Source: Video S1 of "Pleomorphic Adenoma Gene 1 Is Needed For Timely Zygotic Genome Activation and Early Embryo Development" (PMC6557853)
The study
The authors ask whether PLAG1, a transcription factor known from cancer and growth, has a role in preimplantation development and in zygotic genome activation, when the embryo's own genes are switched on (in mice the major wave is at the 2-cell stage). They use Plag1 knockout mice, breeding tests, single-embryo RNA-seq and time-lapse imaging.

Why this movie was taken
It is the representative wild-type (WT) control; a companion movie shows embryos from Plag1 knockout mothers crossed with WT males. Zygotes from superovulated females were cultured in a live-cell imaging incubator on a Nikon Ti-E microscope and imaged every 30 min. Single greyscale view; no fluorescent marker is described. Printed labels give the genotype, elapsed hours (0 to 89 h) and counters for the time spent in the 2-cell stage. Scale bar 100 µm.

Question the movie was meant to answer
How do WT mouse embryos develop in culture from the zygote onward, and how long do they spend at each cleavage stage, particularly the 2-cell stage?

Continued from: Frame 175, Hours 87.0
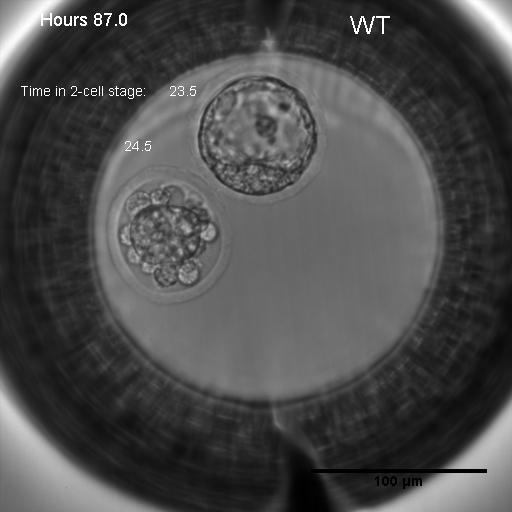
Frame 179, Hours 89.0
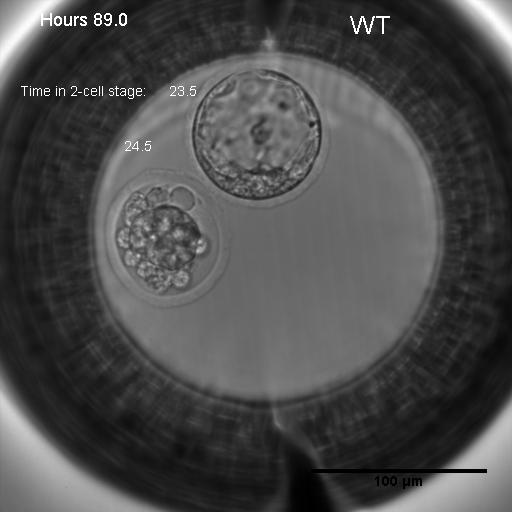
The upper blastocyst reseals and refills after its second collapse. It widens every half hour, by about 10% in all, or roughly a third more volume if near-spherical, and comes back to within about 1% of its earlier peak without another leak. Its bumpy edge becomes smooth and thin, and the perivitelline gap narrows, so the trophectoderm is again holding pressure, probably through ion-driven water entry behind repaired tight junctions. The probable inner cell mass spreads back into a shallow crescent, supporting real flattening with cavity pressure as well as a viewing effect. The dark body persists for 3.5 h while changing shape, which further favours a dying cell or debris over mitosis. No hatching is visible.

The lower embryo does not recover: its coarse core becomes notched, then rounder, and a smooth, pale bleb swells to about a quarter of the zygote's diameter.

These wild-type embryos spent 23.5 and 24.5 h at 2 cells, yet only one became a blastocyst by 89 h, so normal 2-cell timing alone did not predict the outcome.

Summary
Cleavage divides the egg's cytoplasm without growth. In mice, the embryo's own genome takes over at the 2-cell stage, then adhesion and cortical tension compact the cells, and a sealed outer epithelium pumps in fluid. The two wild-type embryos entered the 2-cell stage at about 0 and 2.5 h. Their first blastomeres left it by 23.5 and 27.0 h, and both reached four cells within about an hour (24.5 and 27.5 h). The next rounds were faster: the third cleavage ran over 36.0–38.5 h and 39.0 to about 42 h, and the fourth over about 48.0–50.5 and 52.5–55 h. The upper embryo divided to about 16 cells before compacting; the lower one had partly compacted at 8 cells. Both were compact by 59.5 h, then loosened and resealed around a probable fifth cleavage (from about 61.0 and 67.5 h). The upper embryo cavitated from 78 h and had one dominant blastocoel by 80–80.5 h. It then collapsed and refilled twice (81 and 87 h) and ended about 1.3 times as wide as a zygote, unhatched, with a probable inner cell mass. The lower embryo formed no clear blastocoel and broke up into blebs and fragments from about 81.5 h.

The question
The movie answers the question partly. The 2-cell stage is clear: 23.5 and 24.5 h, with counters that stop when the first blastomere divides. The 4-cell stage lasted about 11–12 h in both embryos (24.5–36.0 and 27.5–39.0 h). From the last third-round to the first fourth-round division, the 8-cell stage lasted about 9.5 h in the upper embryo and about 11 h in the lower, less precisely because cells overlapped; another study reports 7 h for wild type (PMC8096435). The zygote stage cannot be measured, because fertilization preceded the recording. Later cell numbers are inferred. One embryo reached blastocyst (78–89 h) and one failed. In the companion movie, the two embryos lacking maternal PLAG1 show 2-cell counters of 25.5 and 26.5 h, about 2 h longer, yet both are blastocysts by 89 h. Two embryos per movie cannot establish a norm or a difference.

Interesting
1. The embryos' lag widened from 2.5 h at first cleavage to about 3 h at the third, 4–5 h at the fourth and 6.5 h at the probable fifth, before the lower embryo failed. Small marginal bodies, probably polar bodies and perhaps fragments, were present there from 27.5 h. Aneuploidy, fragmentation or culture stress could explain both; that link is a guess. The delay is fairly sure, but fifth-round timing is approximate. Histone-reporter imaging, then single-cell sequencing and death markers, would test it.

2. Cells rounded out of the compacted lower embryo at the fourth round and out of both embryos around the fifth, then resealed, suggesting mitotic tension temporarily overrides E-cadherin adhesion. The shape changes are clear, and rounding out of compacted embryos at the fourth division is known (PMC2781390); the mitotic cause here is probable, especially in the fifth round. Imaging chromatin with membranes and myosin, with mitotic block, would test it.

3. The blastocyst collapsed twice, about 6 h apart, losing roughly a quarter of its volume each time and refilling within about 1.5–2 h; the second followed stalled expansion against a stretched zona. Pressure-triggered junctional leaks could limit size. Collapse is clear, but its trigger is unknown. Fluorescent dextran, pressure measurement, pump inhibition and zona removal could separate leakage, contraction and mitosis.

